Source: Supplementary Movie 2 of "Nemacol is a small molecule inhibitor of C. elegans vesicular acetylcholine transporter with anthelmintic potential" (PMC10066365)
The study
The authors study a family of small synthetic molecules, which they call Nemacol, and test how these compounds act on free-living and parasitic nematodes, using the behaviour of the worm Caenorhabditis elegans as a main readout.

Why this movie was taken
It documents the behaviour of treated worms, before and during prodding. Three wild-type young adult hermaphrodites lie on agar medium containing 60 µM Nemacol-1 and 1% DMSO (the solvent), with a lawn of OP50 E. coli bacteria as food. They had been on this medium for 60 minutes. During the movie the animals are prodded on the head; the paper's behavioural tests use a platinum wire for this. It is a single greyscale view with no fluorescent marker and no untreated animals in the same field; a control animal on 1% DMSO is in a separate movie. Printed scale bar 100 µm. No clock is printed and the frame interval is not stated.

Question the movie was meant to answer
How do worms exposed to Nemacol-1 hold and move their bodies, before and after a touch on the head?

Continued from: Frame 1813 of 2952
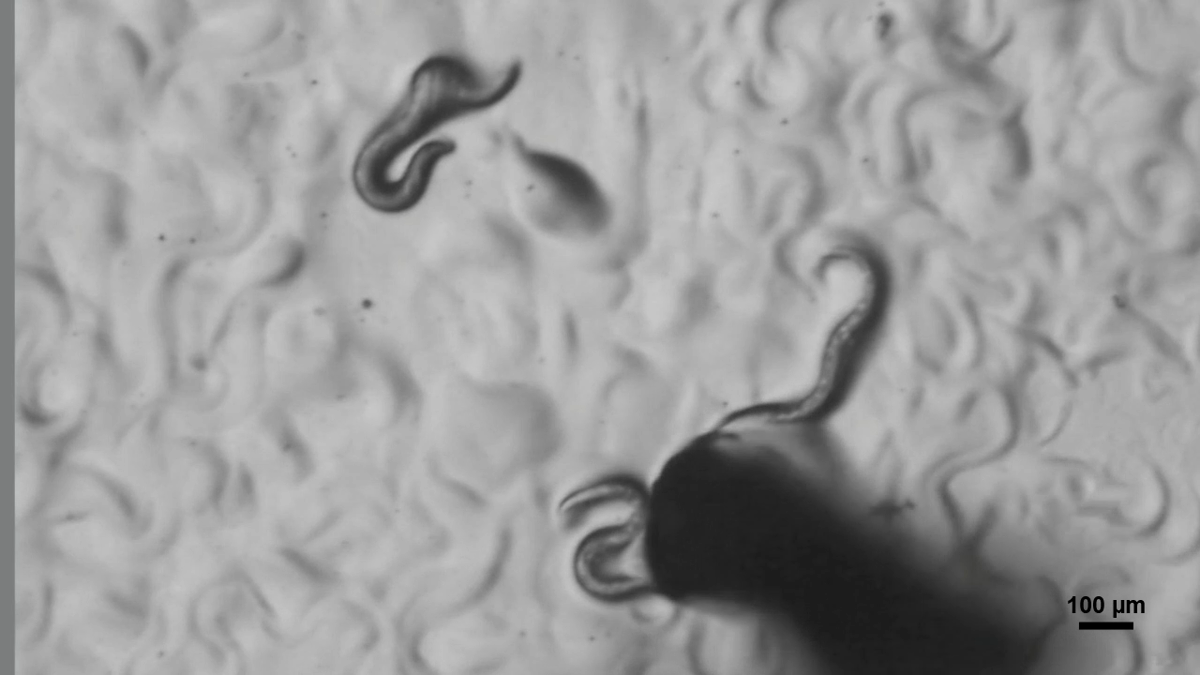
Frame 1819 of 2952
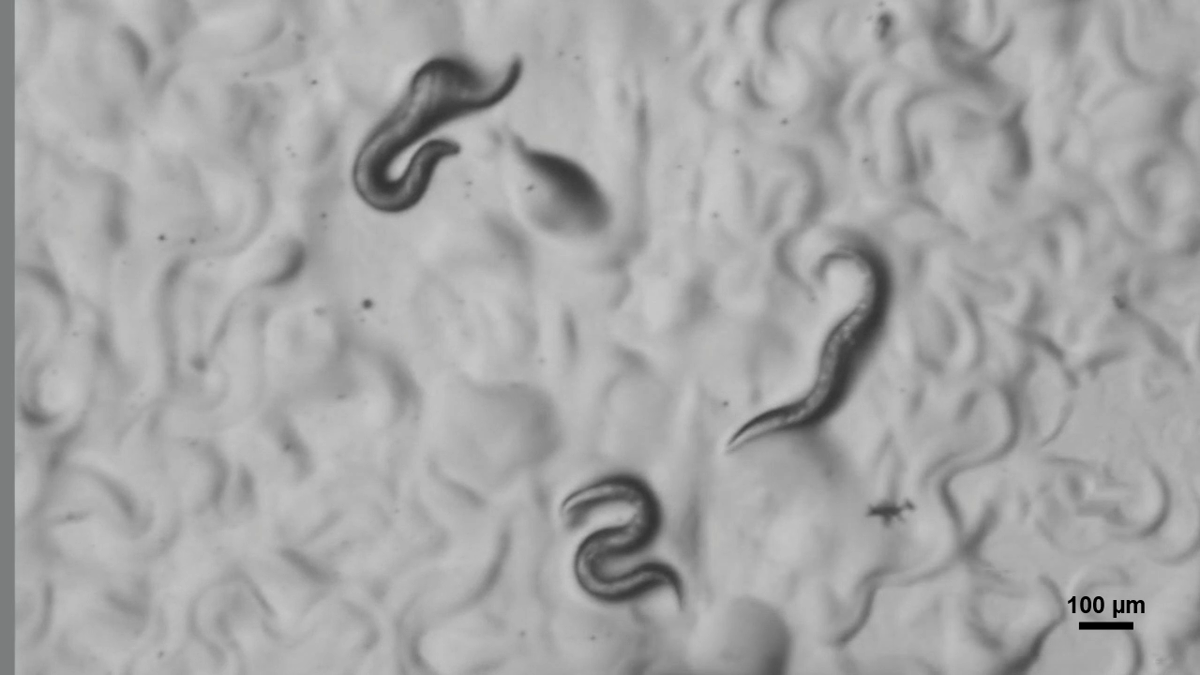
The right-hand worm's lower end springs away from the withdrawing wire and then stays still, so this looks like passive release rather than a touch response. The end had been bent along the tool. It straightens into a gentle curve as soon as the wire leaves, with almost no further change, while the hook at the other end and the midbody keep their shape. The pressurised body and elastic cuticle, perhaps with residual muscle tone, would produce such a recoil without any command from the nervous system. This supports the earlier reading that the wire or its liquid film was pulling that end. No bend travels along the body to begin an escape, but the interval may be too short to exclude a delayed one, and it is still unclear which end is the head.

The lower worm, now uncovered, keeps its deep S with no sign of withdrawal, though contact was hidden. The upper worm's leading end barely advances, so its movement has almost paused.

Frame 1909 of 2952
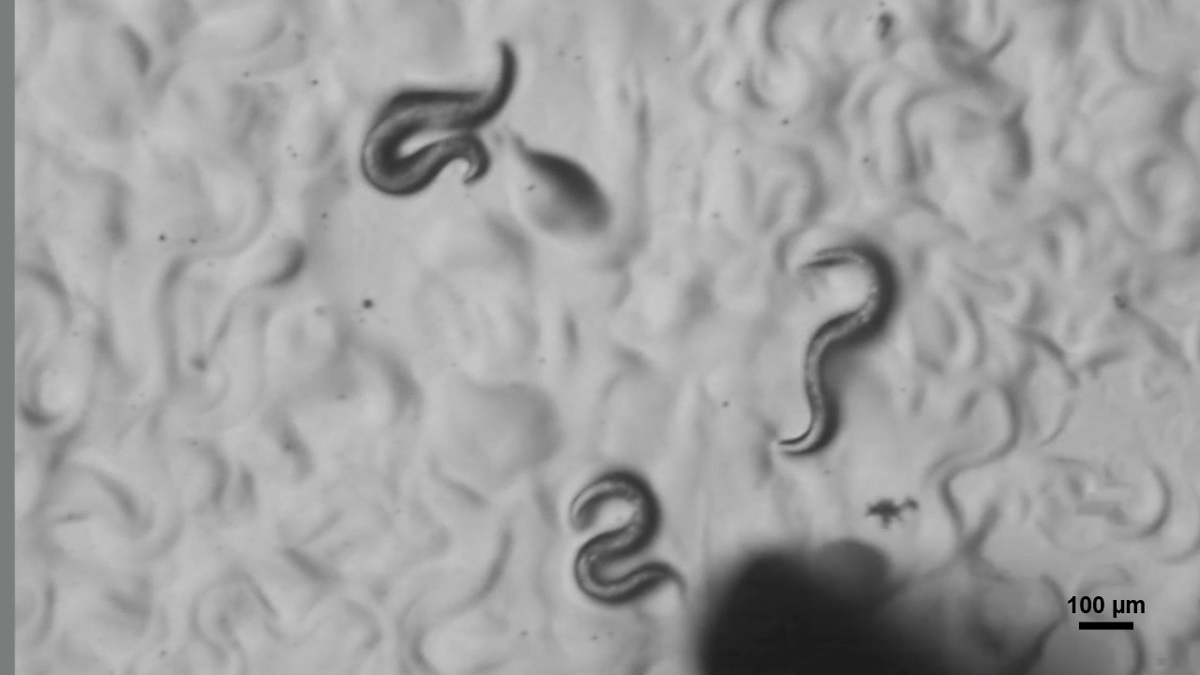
The right-hand worm can still move slightly on its own, which corrects my reading that only passive recoil followed the last contact. Before the wire returns, its lower end draws in and lifts while the hooked end slides outward by a few hundredths of a millimetre and the midbody bend sharpens. It then stops. This could be a weak, delayed withdrawal, a reversal if the lower end is the head, though slow elastic return toward its old S may contribute. When the wire reaches the lower end again, that half ends up swung beneath the midbody, with its tip curled up. The hooked end barely advances, so dragging is likelier than escape, and any active bend is hidden by contact.

The upper worm, untouched, pushes its leading end onward and curls it over as its U closes. Its motor drive therefore persists, but spends itself on folding. The lower worm keeps its deep bends with the wire close to the end that led its earlier crawl, now drawn out to a thin point, and only curls its opposite end slightly. Its ends have swapped their apparent shapes, so which one is its head is less certain than I assumed.

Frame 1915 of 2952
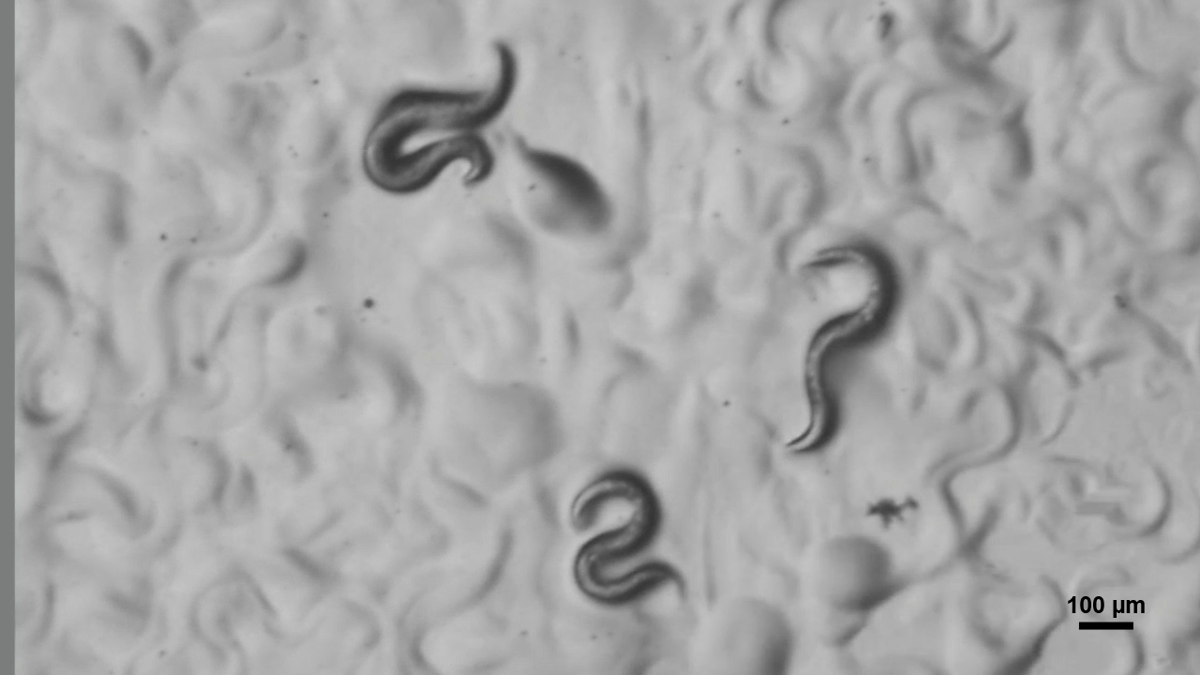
The right-hand worm's lower tip uncurls slightly, by about 10 to 20 µm, while its midbody bend and the hook at its other end stay as they were. The wire was already clear of this tip when the interval began, so the change is not an immediate snap-back like the earlier one. It could be a small active bend, from muscle easing on one side or shortening on the other, or slow elastic recovery after the tip was swung beneath the midbody. Either way, the movement stays local: no bend travels along the body, so this latest contact has not yet produced an escape, although the interval is only a few frames.

The lower worm keeps its deep S as the nearby wire leaves, with no visible withdrawal, but no clear contact was seen. The upper worm's fold is almost unchanged, with only slight shifts at its ends, so its earlier advance has nearly paused.

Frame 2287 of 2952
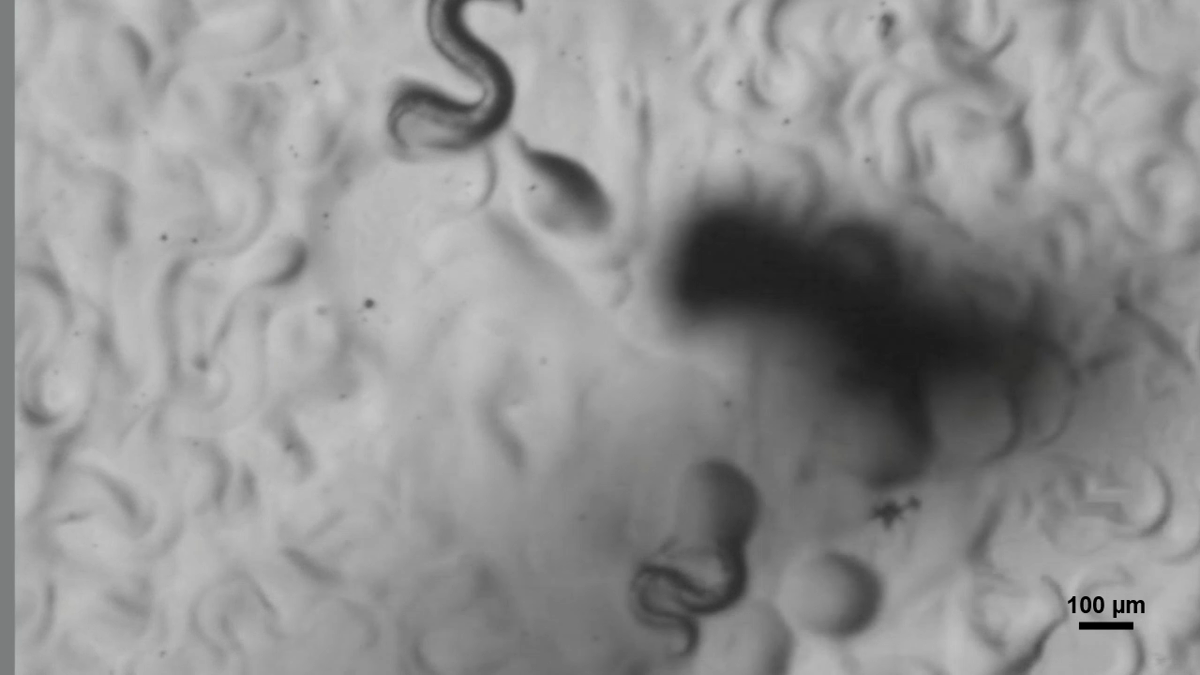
The upper worm switches direction, so its motor circuit can drive the body both ways. It first feeds its lower end outward. At about frames 2116 to 2121 that end starts to draw in and the opposite end then leads, while the wire is still out of focus roughly 0.3 mm away. Only afterwards does the wire push through the lawn toward the worm and leave a smear, without visible contact. Touch is thus not needed to explain the switch, although vibration or moving fluid could have helped. The end now leading was the first one touched and looks rounded, so the worm has probably ended its reversal and begun forward crawling, as animals do in other work after a touch-evoked reversal (PMC3614513). The body threads through deep bends and partly leaves the view.

The lower worm, untouched, swings one tip from curled in to extended while the rest stays still. The tip is rounded and moves alone, as a head does, though I had taken it for the tail, so the direction of its earlier crawl is open. The wire then displaces and folds it.

The wire meets the right-hand worm's lower tip near frame 2016 with no withdrawal, then folds that half inward. Later, with the hook clear of the tool, its upper end draws in by about 50 µm and the midbody bend deepens: weak active bending, not an escape.

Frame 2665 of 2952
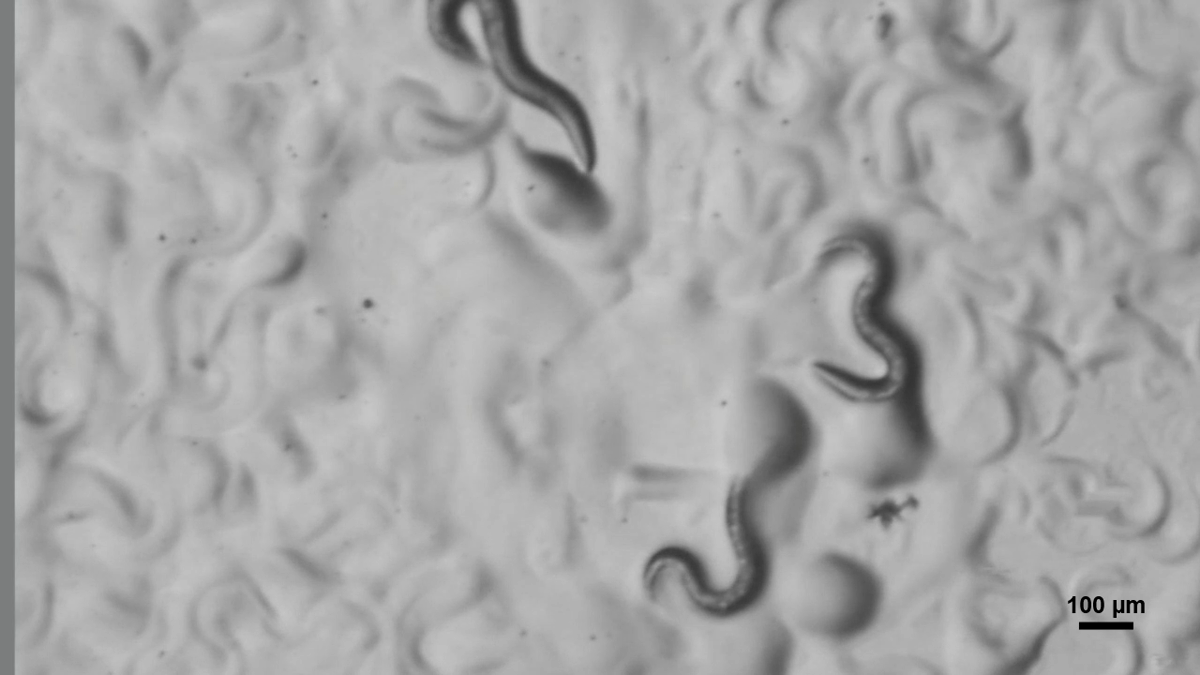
The upper worm keeps to its new direction with no wire nearby, so its command circuit and motor neurons can hold a direction. The leading end re-enters the view and extends along its own bend, pauses, then advances again, while the trailing end is drawn out of its old loop and leaves an imprint. The leading tip is rounded and swings from side to side as it goes, the exploratory movement of a head; in other work such head movements are suppressed during touch-evoked backing (PMC3614513). This is therefore probably forward crawling driven by B-type motor neurons, not continued withdrawal, though progress is slow and intermittent.

The lower worm's tight folds open into a broad S after the wire covers it repeatedly. A fresh scrape in the lawn suggests pulling, but the body still extends slightly once the wire lifts off; active withdrawal and elastic recoil both fit. Its hooked end then draws in slowly by a few hundredths of a millimetre, leaving an imprint, so some weak movement continues without a sustained escape.

The right-hand worm keeps its hooked S as the out-of-focus wire passes overhead. Without visible contact, this shows persistent posture, not touch insensitivity.

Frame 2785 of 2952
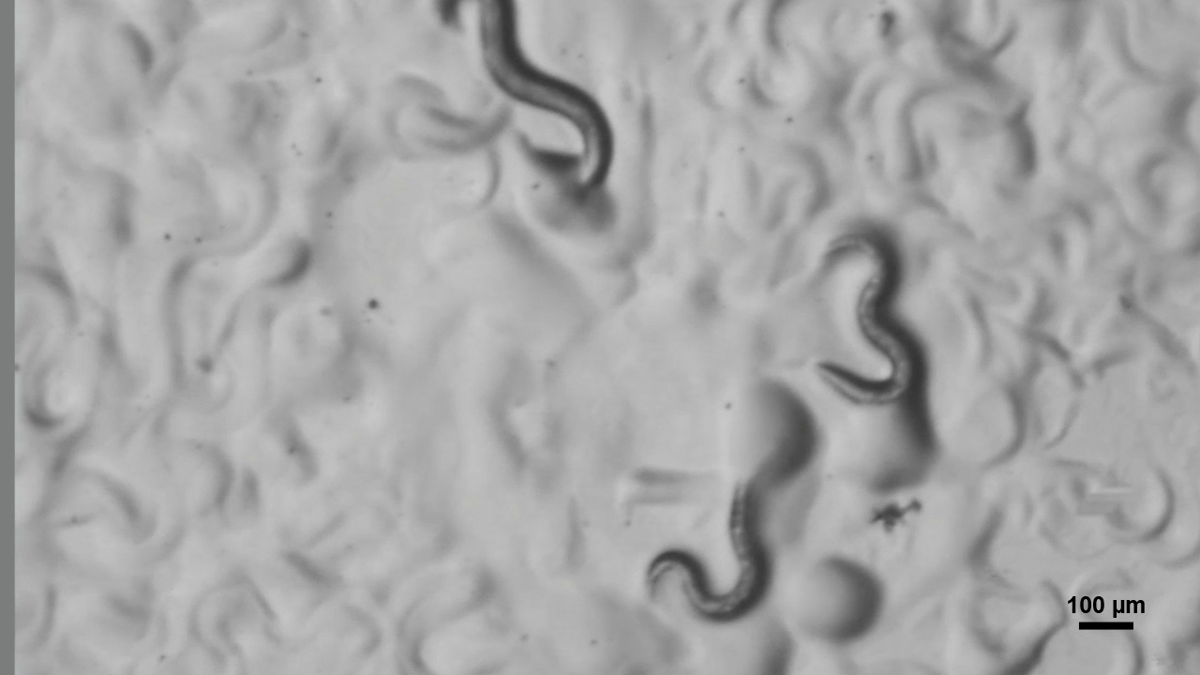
The upper worm is still driving its body in the same direction with no wire nearby, so its motor output persists, though it remains slow. Its leading end, probably the head, first pushes forward a few hundredths of a millimetre, then makes little further headway. Meanwhile, the body behind it keeps feeding in and bows outward into a deeper bend, and the trailing arm of the old loop is drawn almost out of view. This fits continued forward crawling through B-type motor neurons, with muscle on one side shortening too strongly, so thrust again goes into bending. The raised fluid or lawn around the tip could also resist it, and that end is now partly obscured.

The lower and right-hand worms hold their S-shapes, with at most a few micrometres of creep at the lower worm's hooked end. Its opening after the wire has therefore not led to a sustained escape. Neither is touched here, so stillness again cannot separate weak motor drive from quiescence.

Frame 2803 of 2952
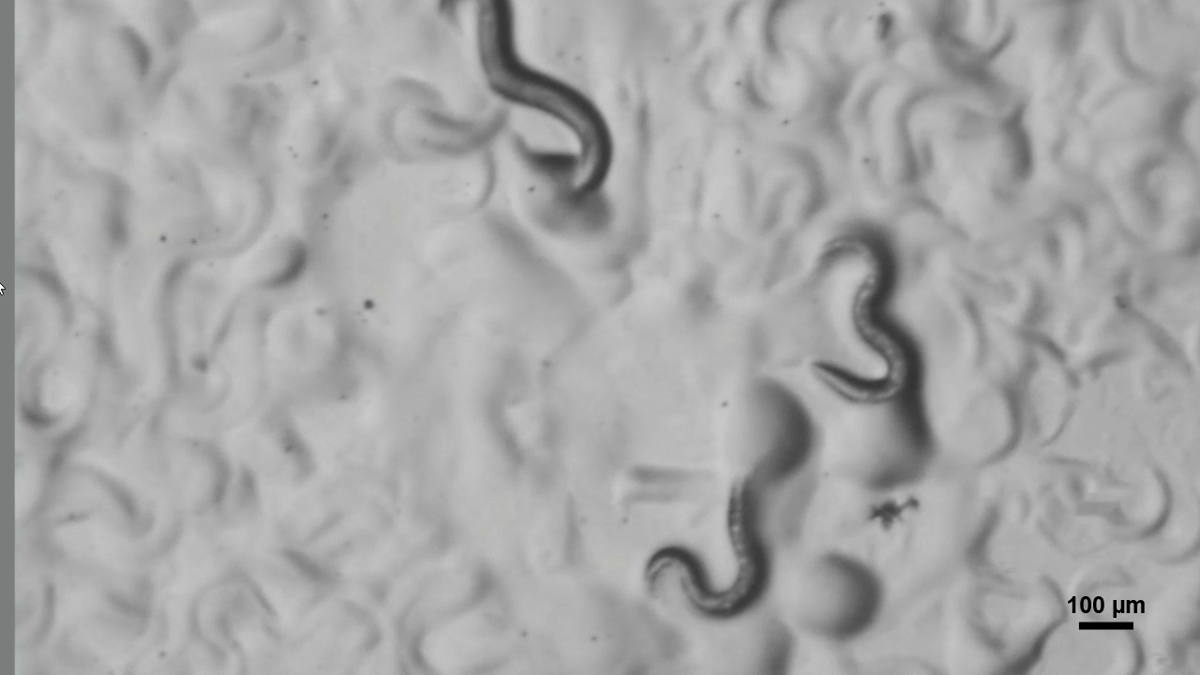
All three worms are essentially holding their postures, so the upper worm's crawl has nearly stalled. Its body still lies in the same deep bend, with the probable head end partly hidden in the raised lawn or fluid. Any further creep into that bend is no more than about 10 µm, close to the limit of what can be followed once the shift of the whole field is discounted. The motor drive has probably paused or weakened, as in its earlier stop-and-start progress, although resistance at the buried tip could also hold it back.

The lower and right-hand worms keep their S-shapes with no bend passing along either body and no wire nearby. For the lower worm, this extends the lack of sustained escape after its coil opened. The interval is short and no animal is touched, so it adds evidence of persistent bending but does not separate continued muscle tone from quiescence or the hold of the surface film.

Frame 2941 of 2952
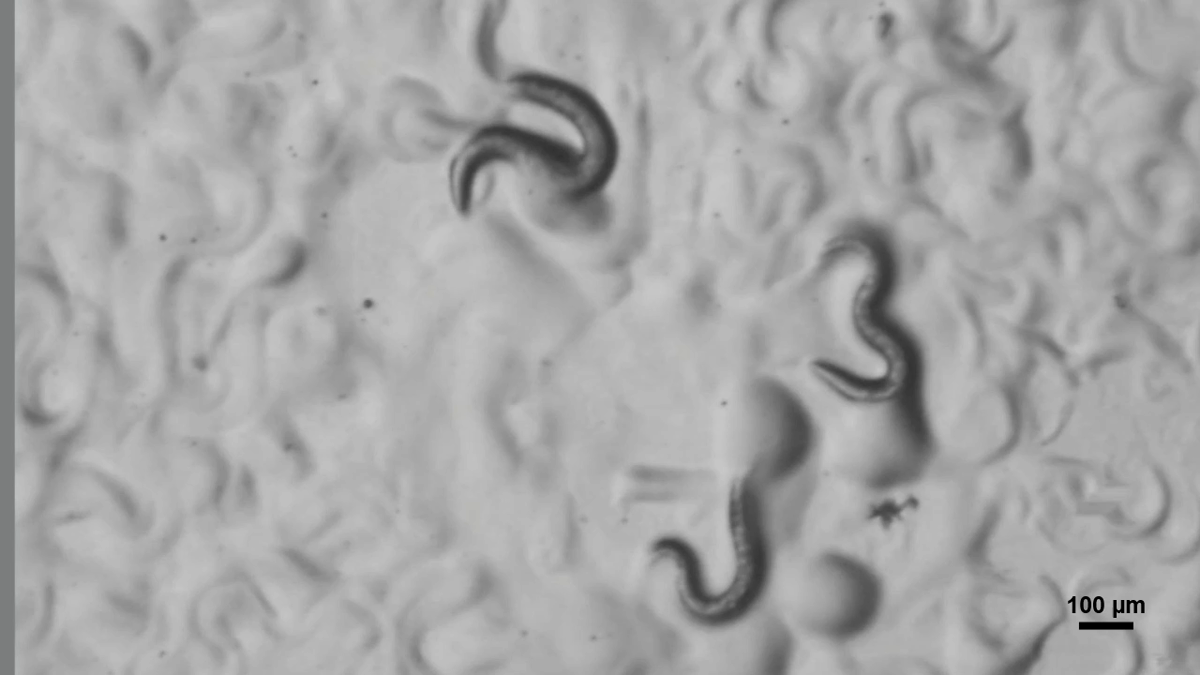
The upper worm restarts its crawl with no wire nearby, so its motor circuit had paused rather than failed. After a brief hold, the leading end pushes out of the fold steadily for about 200 µm, first one way and then curling the other. The trailing arm is drawn in behind it, leaving an imprint. The body passes through bends that stay nearly fixed on the lawn, so dorsal and ventral contraction alternate in order, and the mound did not lastingly trap the leading end, as I had suggested it might. The end that leads is the one that swung from side to side earlier, so this is probably continued forward crawling through B-type motor neurons. The bends remain deep, so progress still partly goes into folding.

The lower worm, also untouched, draws its hooked end in by about 60 µm and opens that hook. This late change probably reflects weak active movement more than elastic recoil, without a full escape wave. The right-hand worm holds its S, still either sustained tone or quiescence.

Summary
Crawling requires dorsal and ventral body-wall muscles to contract alternately, and head touch normally recruits command interneurons that switch the worm into reverse. The frame interval is unstated, so times are frame numbers. At frame 1 all three worms hold deep bends. The lower worm crawls untouched, mainly between frames 67 and 817, then curls into a coil that it holds at 1039 and slowly loosens by itself before the wire reaches it at about 1610. The upper worm moves little until the wire meets its probable head at about 1246. It then reverses in deep folds, continuing after the wire leaves. At about 2116 to 2121 it switches direction before any visible touch, and crawls, probably head first, intermittently to 2941. The right-hand worm holds an S until the wire reaches it at about 1690; it then straightens briefly and later shows only small local movements. The circuit can therefore still generate ordered waves in at least two animals, but bends are deep, pauses long and displacement small. Impaired coordination of motor output is probable; its molecular cause is not shown.

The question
The movie answers this partly. Before touch, the worms hold strongly curved postures (frames 1 and 817) and mostly stay still, although the lower one crawls and then coils. After prodding, the upper worm makes a prolonged, deeply folded reversal (about 1250–2110) that gains little distance, then turns to forward crawling. The lower worm is opened by the wire without a sustained escape (2521–2665). The right-hand worm responds briefly (1706–1741) but does not withdraw from a visible touch at its lower tip (2016), and its hooked S persists to 2941. The worms are thus not uniformly paralysed, but none makes an efficient reversal. In the separate control movie, the worm crawls in shallow waves and, after head touch, backs most of a body length before turning; unstated frame intervals prevent a comparison of speed. Head identity is probable in the upper worm but uncertain in the other two, and the wire hides much of the contact. With one control animal, failed sensing cannot be separated from failed movement.

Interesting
First, bends travel in order yet become too deep for efficient thrust (lower worm, 445–1015; upper, 1411–2101). Wave generation may be spared while bend depth is poorly limited, as in mutants of the vesicular acetylcholine transporter, which coil (PMC8664489). I am moderately sure of the pattern, unsure of the cause. Muscle calcium imaging, aldicarb and levamisole sensitivity, and cholinergic mutants would test it.

Second, the upper worm's reversal lasts over 800 frames and ends without a visible touch, and its later crawl stalls and restarts. The command state may outlast its motor output, or weak output may simply stretch a normal escape sequence of reversal and forward crawling. I am fairly sure of the switch and restart, not of the mechanism. Imaging AVA and AVB with A- and B-type motor neurons, at a known frame rate, would separate these.

Third, the three animals differ greatly in mobility, and the upper worm looks larger. Uptake, size or behavioural state could set sensitivity. With three worms prodded unequally, confidence is low. Compound levels, size-matched dose series, and washout with standardised touch in many worms would test this.

